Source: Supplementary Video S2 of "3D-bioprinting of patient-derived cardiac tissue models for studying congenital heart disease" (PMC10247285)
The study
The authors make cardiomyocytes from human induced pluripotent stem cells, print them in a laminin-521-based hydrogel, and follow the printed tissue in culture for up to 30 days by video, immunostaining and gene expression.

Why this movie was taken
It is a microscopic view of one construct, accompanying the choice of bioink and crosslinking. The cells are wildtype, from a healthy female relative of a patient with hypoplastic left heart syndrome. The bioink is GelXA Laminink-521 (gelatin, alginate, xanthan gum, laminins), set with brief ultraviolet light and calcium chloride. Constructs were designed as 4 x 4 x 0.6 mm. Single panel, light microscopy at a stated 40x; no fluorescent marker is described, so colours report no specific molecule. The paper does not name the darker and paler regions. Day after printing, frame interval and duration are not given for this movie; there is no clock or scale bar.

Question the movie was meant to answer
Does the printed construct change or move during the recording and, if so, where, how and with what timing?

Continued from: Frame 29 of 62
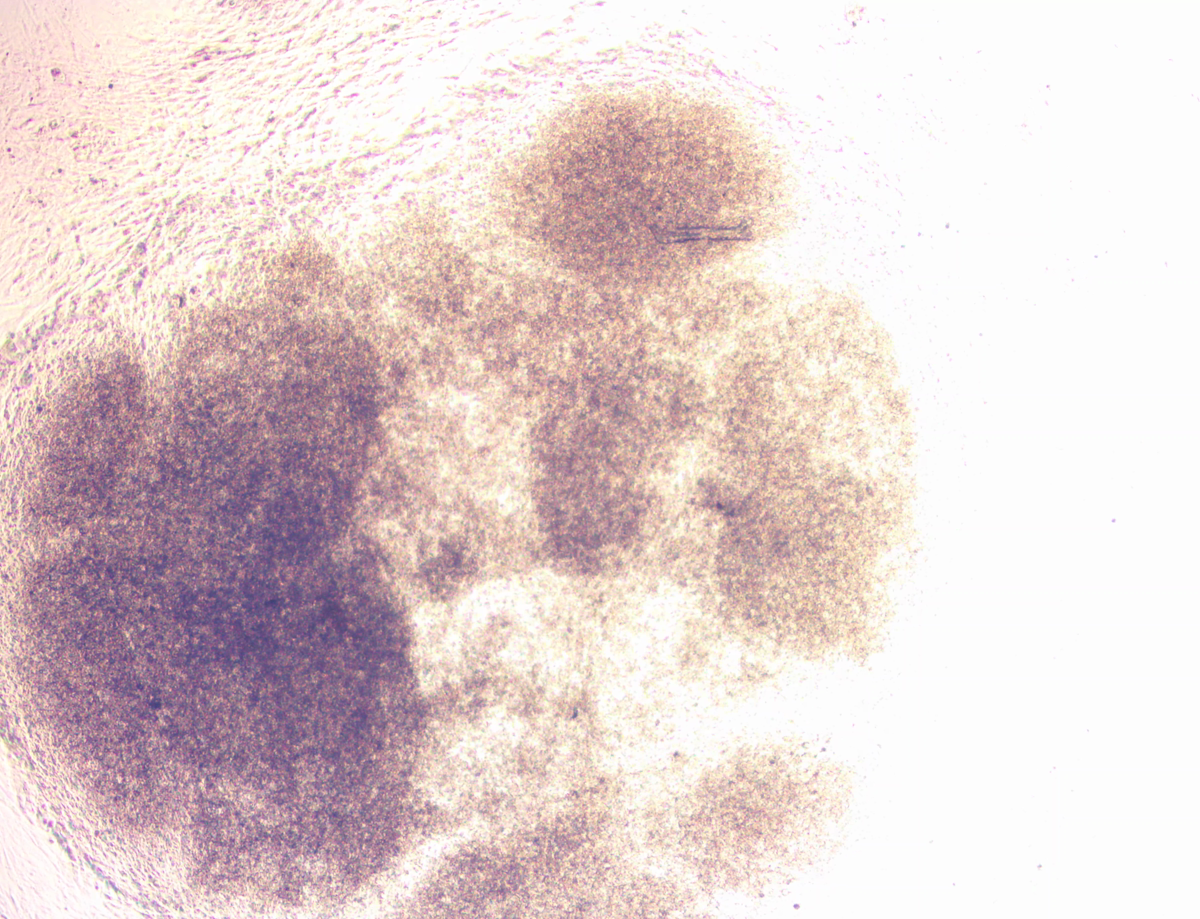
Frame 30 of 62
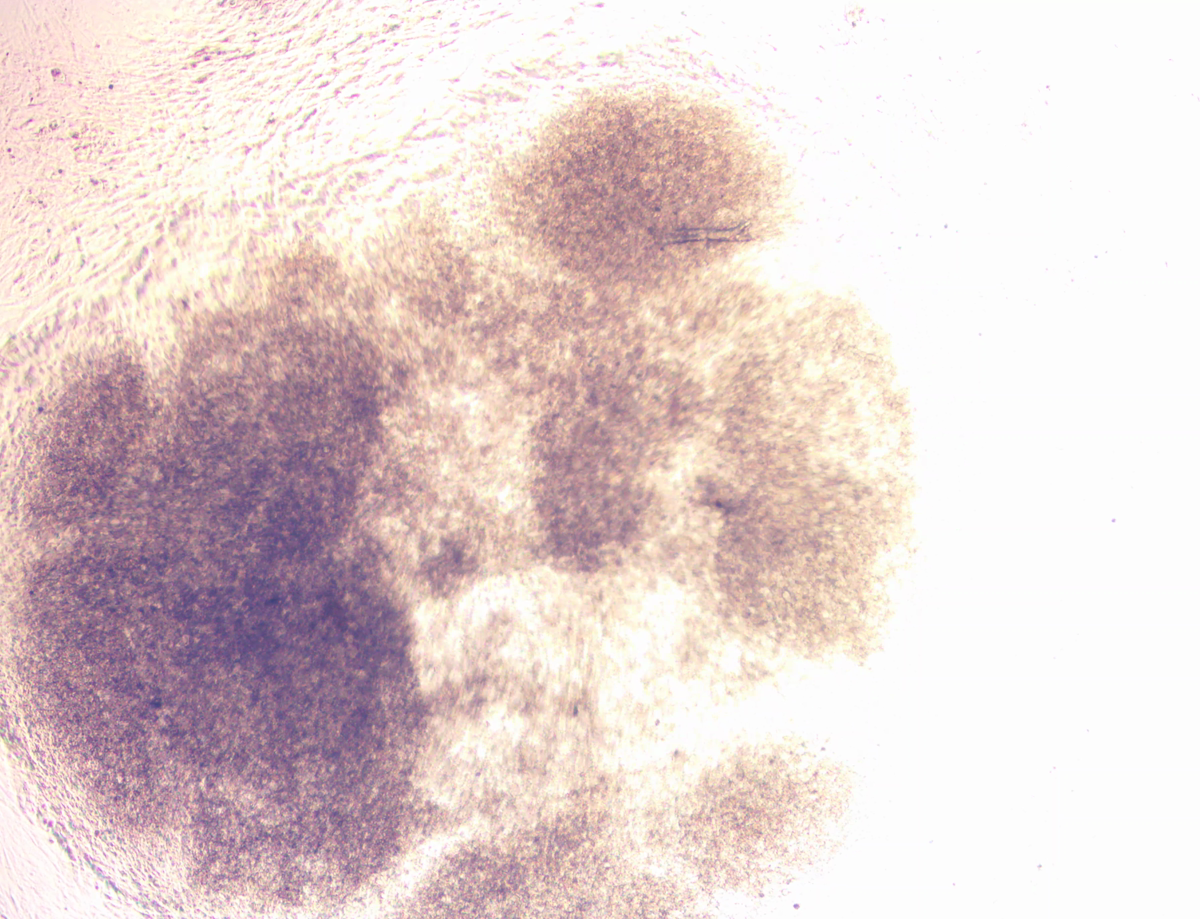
The construct has begun its next contraction. The flank layer, the dense lobe's upper shoulder and the round lobe smear abruptly and have covered about two fifths of their inward travel, while the free-edge lobe has covered less and outside specks stay put. Probably pacemaker cells reached threshold, and calcium release engaged crossbridges within about one frame.

The start is uneven, but not quite as before. The lower dense lobe and small lower lobe stay fairly crisp and have hardly left their resting places, as at the previous onset. The pale tissue beneath the centre, however, is already streaking inward, and the small dark clump in the notch has been pulled toward the shoulder; last time the lower pale tissue was still at rest in the onset frame. So the lower tissue may be joining in sooner, by a changed activation order or a changed balance of pull.

The streaked flank layer is mechanically attached to the beating mass, though it may be pulled passively. This onset comes 16 frames after the last, one of which only repeats the picture before it, compared with 14 between the two releases.

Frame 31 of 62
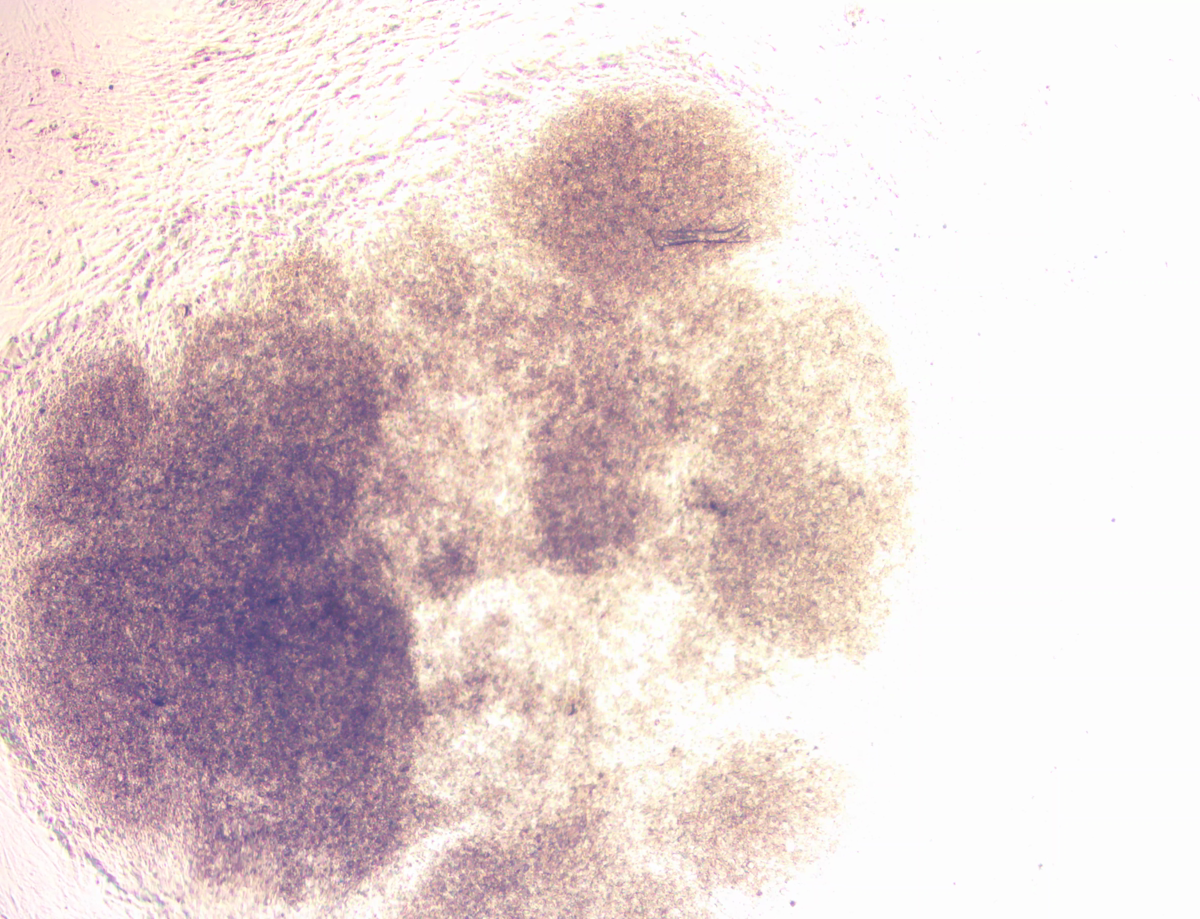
The heart muscle has nearly finished its inward stroke, with calcium probably high and crossbridges engaged. The grain smeared one frame ago is crisp again, so most shortening took about two frames. The fibre in the round lobe has shifted further inward and bent slightly, the free-edge clump has moved well toward the centre, and the lower dense lobe has come all the way in. Outside specks hardly shift.

The motion is roughly radial, but its centre is not the central column, which itself moves toward the dense lobe by about as much as the shoulder moves the other way. The tissue converges on the region around the notch and the small dark clump beside the dense lobe, probably where pulls from surrounding muscle balance. That point need be neither the pacemaker nor the strongest muscle, since a shared gel could balance passively transmitted forces there too.

The lower dense lobe does not lag this time, and the pale tissue beneath the centre slightly overshoots. In the previous beat both were only about halfway in at this stage, so the order of shortening varies between beats, which a fixed camera delay would not produce.

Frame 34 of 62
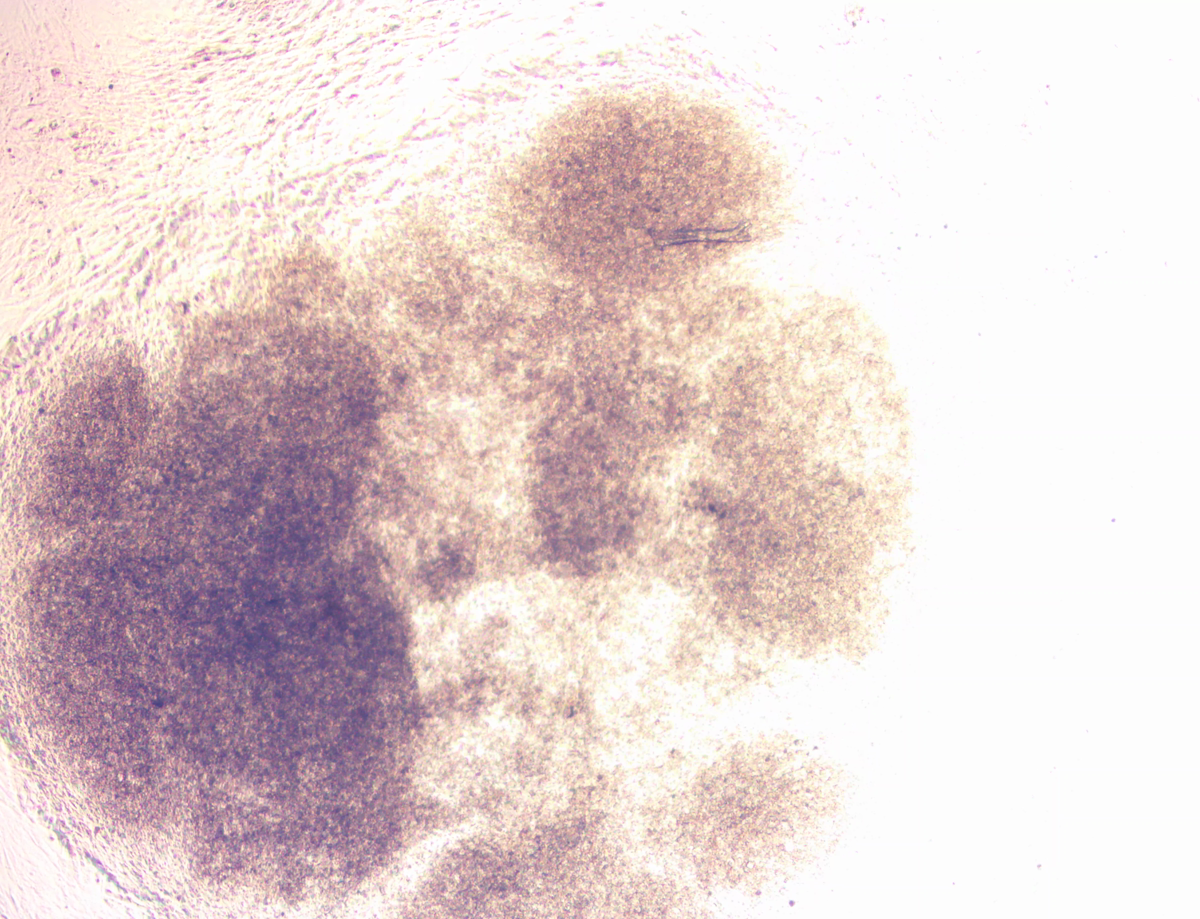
The muscle has passed through full contraction and is starting to let go. The lobes completed their inward travel and stayed crisp in their places for about two frames. In this frame the grain softens over the dense lobe's shoulder and the paler tissue beside it, and the flank layer has already given back about a quarter of its travel. The shoulder and lower dense lobe have slipped outward too, the round lobe a little, while the free-edge and small lower lobes are still fully drawn in and outside specks stay nearly put.

Calcium has probably fallen far enough, through SERCA and sodium-calcium exchange, for crossbridges to detach on the flank side first. With the free edge still held, the central tissue is again drawn away from the flank.

The flank's release begins 15 frames after its previous one and, leaving out the repeated picture in the earlier beat, four pictures after contraction onset in both. Such repeatability favours paced contraction and relaxation over slow gel creep, which would not reverse on a schedule.

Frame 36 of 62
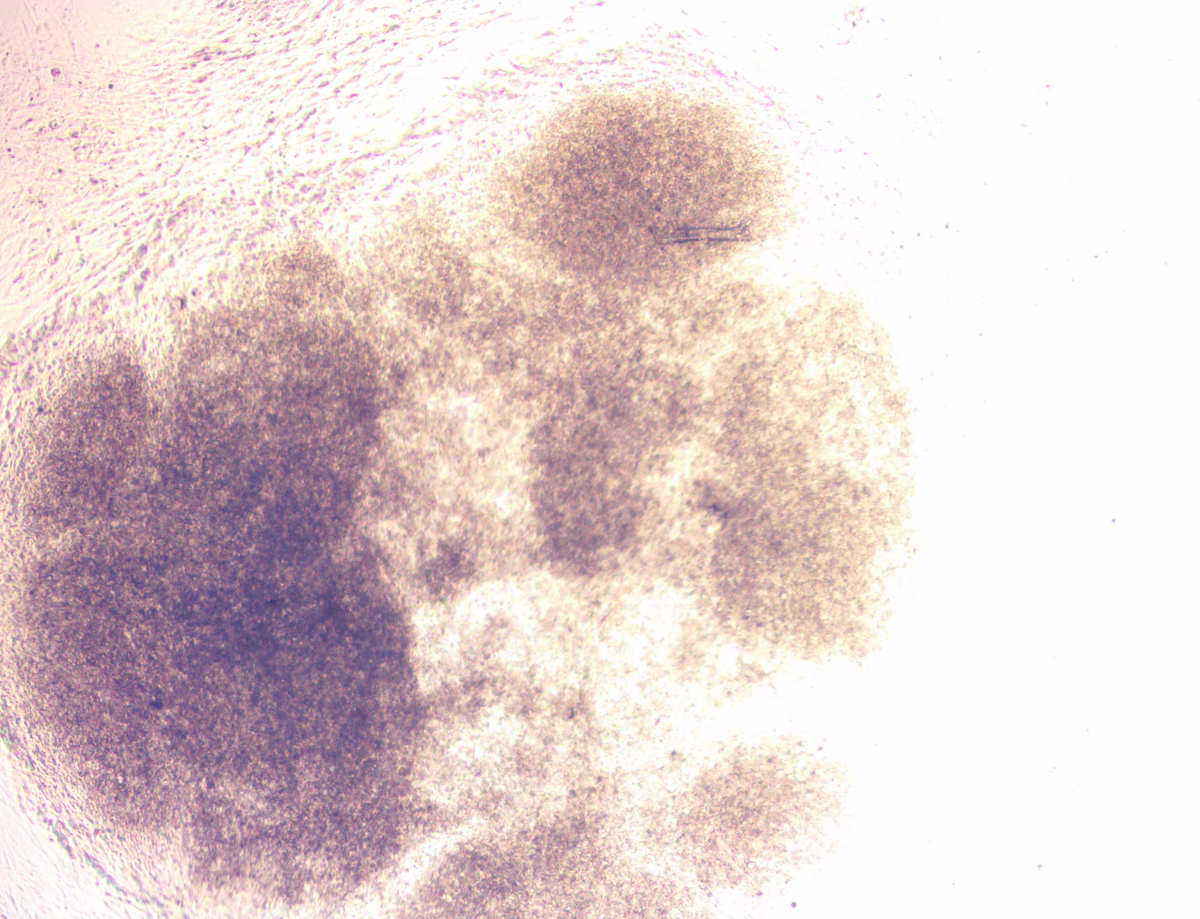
The muscle is now about two thirds of the way through its release. The intervening frame only repeats the picture before it, so this frame follows directly on the first slip of the flank layer. The grain smears across the dense shoulder, the central column and the free-edge lobe. The flank layer and lower dense lobe have returned most of the way, the fibre in the round lobe has moved outward and straightened, and the free-edge clump is about halfway out, with the small lower lobe behind it. Outside specks stay put. As before, falling calcium and crossbridge detachment probably let strained gel and cells recoil.

The order repeats for the third time: flank and dense lobe first, free edge and small lower lobe last. The length of the contraction is also nearly unchanged: about four pictures between half-shortened and half-released in the flank, in this beat and the last. The rest before this beat, in contrast, was one or two pictures longer than the one before it. Variable pacemaker drift during diastole, with fairly constant action potential and calcium transient durations, could explain that, but few beats have been seen.

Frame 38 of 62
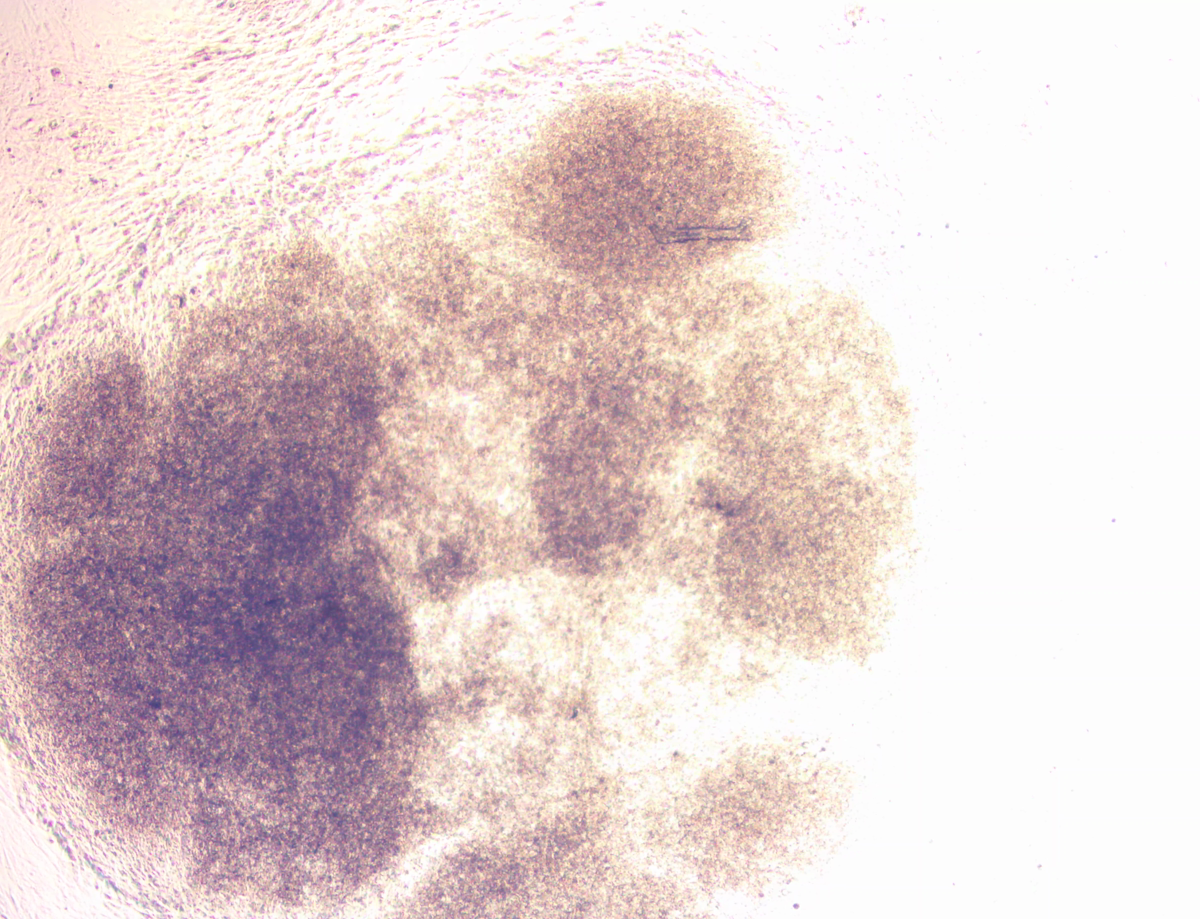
The muscle has come almost fully back from its third visible release and enters rest, probably in diastole with calcium low and few crossbridges engaged. The grain that smeared through the central column and free-edge lobe sharpened one frame ago and stays crisp. The free-edge clump and the small lower lobe's rim still move slightly outward in this step, leaving about a twentieth of the travel undone. As after the previous release, the fast recoil passes into a slow tail. Elastic matrix and cells could drive the fast part; slowly falling calcium or the viscous part of the gel could account for the tail.

The flank and round lobe settled ahead of the free-edge lobe, as in both previous releases, so the order is probably real. It could mean later relaxation at the free edge or a softer mechanical path there. If the earlier rests are a guide, the next contraction should begin about six to eight frames from now.

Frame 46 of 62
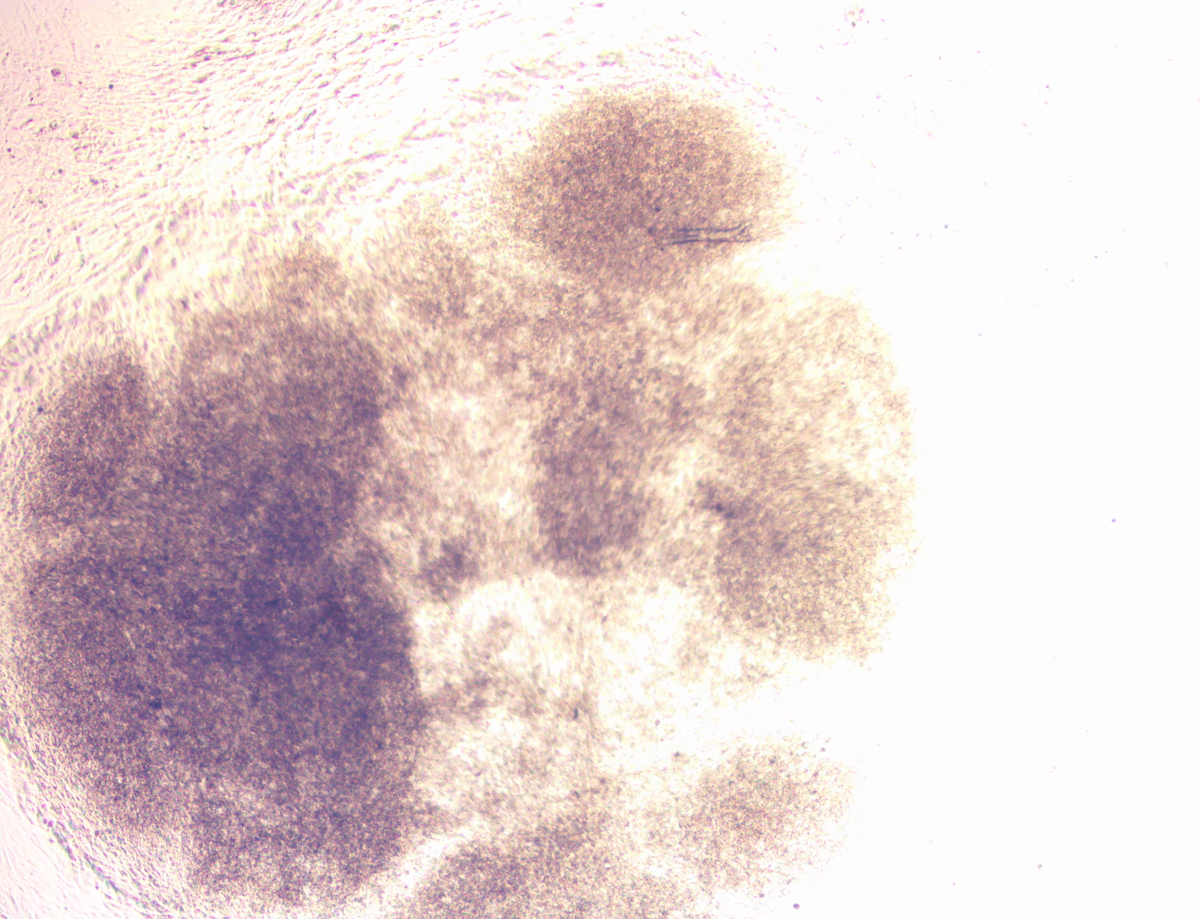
The muscle rested through most of this interval and has now begun another contraction. During the rest the last few percent of outward travel faded away and the grain stayed crisp. In this frame it smears abruptly across the dense lobe's shoulder, the central column and the free-edge lobe. The flank layer, the shoulder and the round lobe have covered nearly half of their inward travel, while the free-edge clump has only just started and outside specks stay put. The stroke is probably caught early, as calcium release engages crossbridges.

The lower dense lobe and small lower lobe are still at rest. The pale tissue beneath the centre, which at the previous onset was already moving inward, is now carried slightly the other way, ahead of the advancing shoulder. So the upper, flank-side muscle seems to shorten well before the lower tissue begins to pull, as it did two beats ago. The activation order or the balance of forces therefore differs from beat to beat, although the flank side starts early each time.

This onset comes 16 frames after the last, as the previous one did, consistent with fairly steady spontaneous pacemaking.

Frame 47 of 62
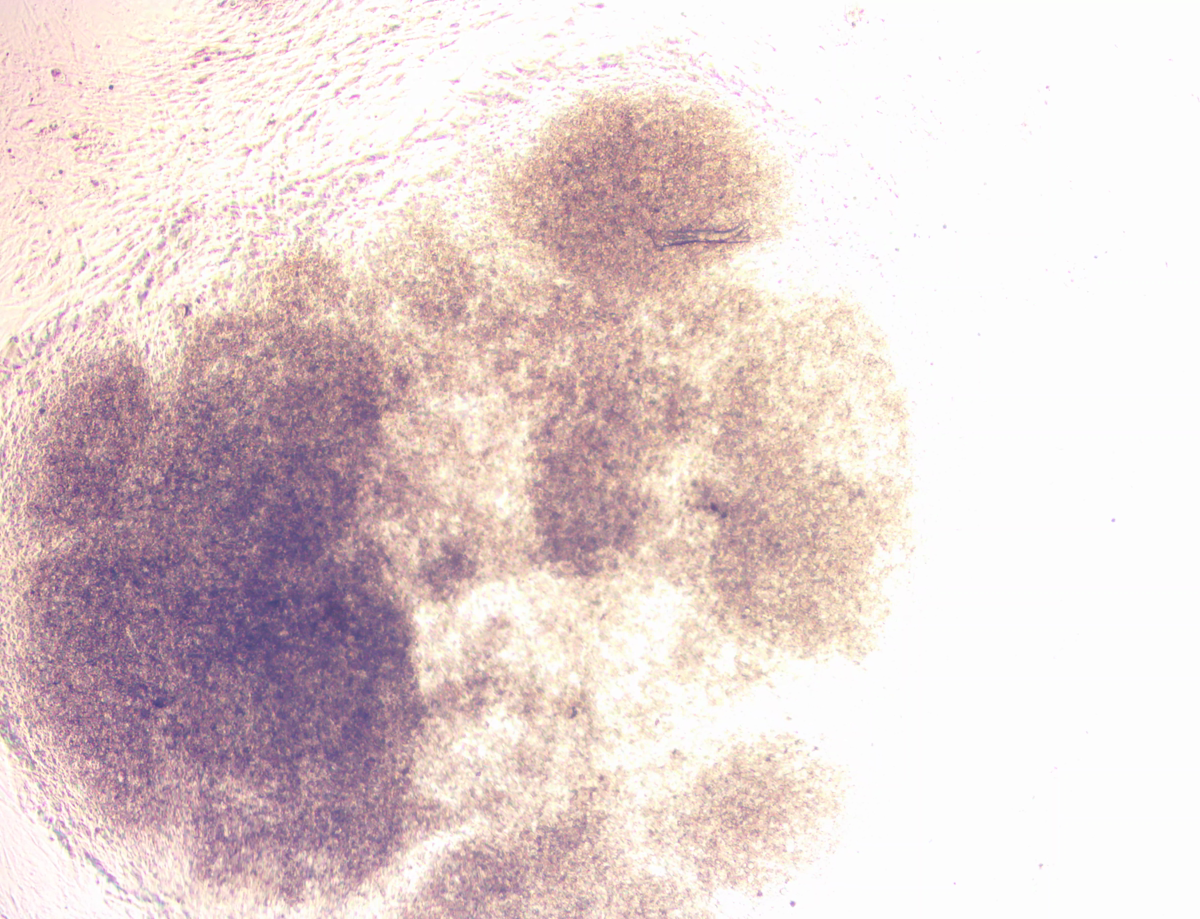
The heart muscle has completed most of its shortening, with calcium probably high and crossbridges engaged. The central column, dense shoulder and free-edge lobe are crisp again. The fibre in the round lobe has shifted inward and bent, the free-edge clump has moved well toward the centre, and the small lower lobe's rim has drawn in, while outside specks hardly shift. Inward movement from several sides confirms the contraction inferred one frame ago.

The lower tissue is late. The flank and shoulder are almost fully shortened, but the lower dense lobe and the pale tissue beneath the centre have covered only half to two thirds of their travel, and the lobe's lower end streaks lengthwise as it moves. The same lag, more than half a frame, followed the contraction two beats ago; in the beat between, the lower lobe arrived with the shoulder. A fixed line-by-line camera delay would look the same in every beat, so later activation or slower pull in the lower tissue is more likely. If the earlier beats are a guide, release should begin within about three frames.

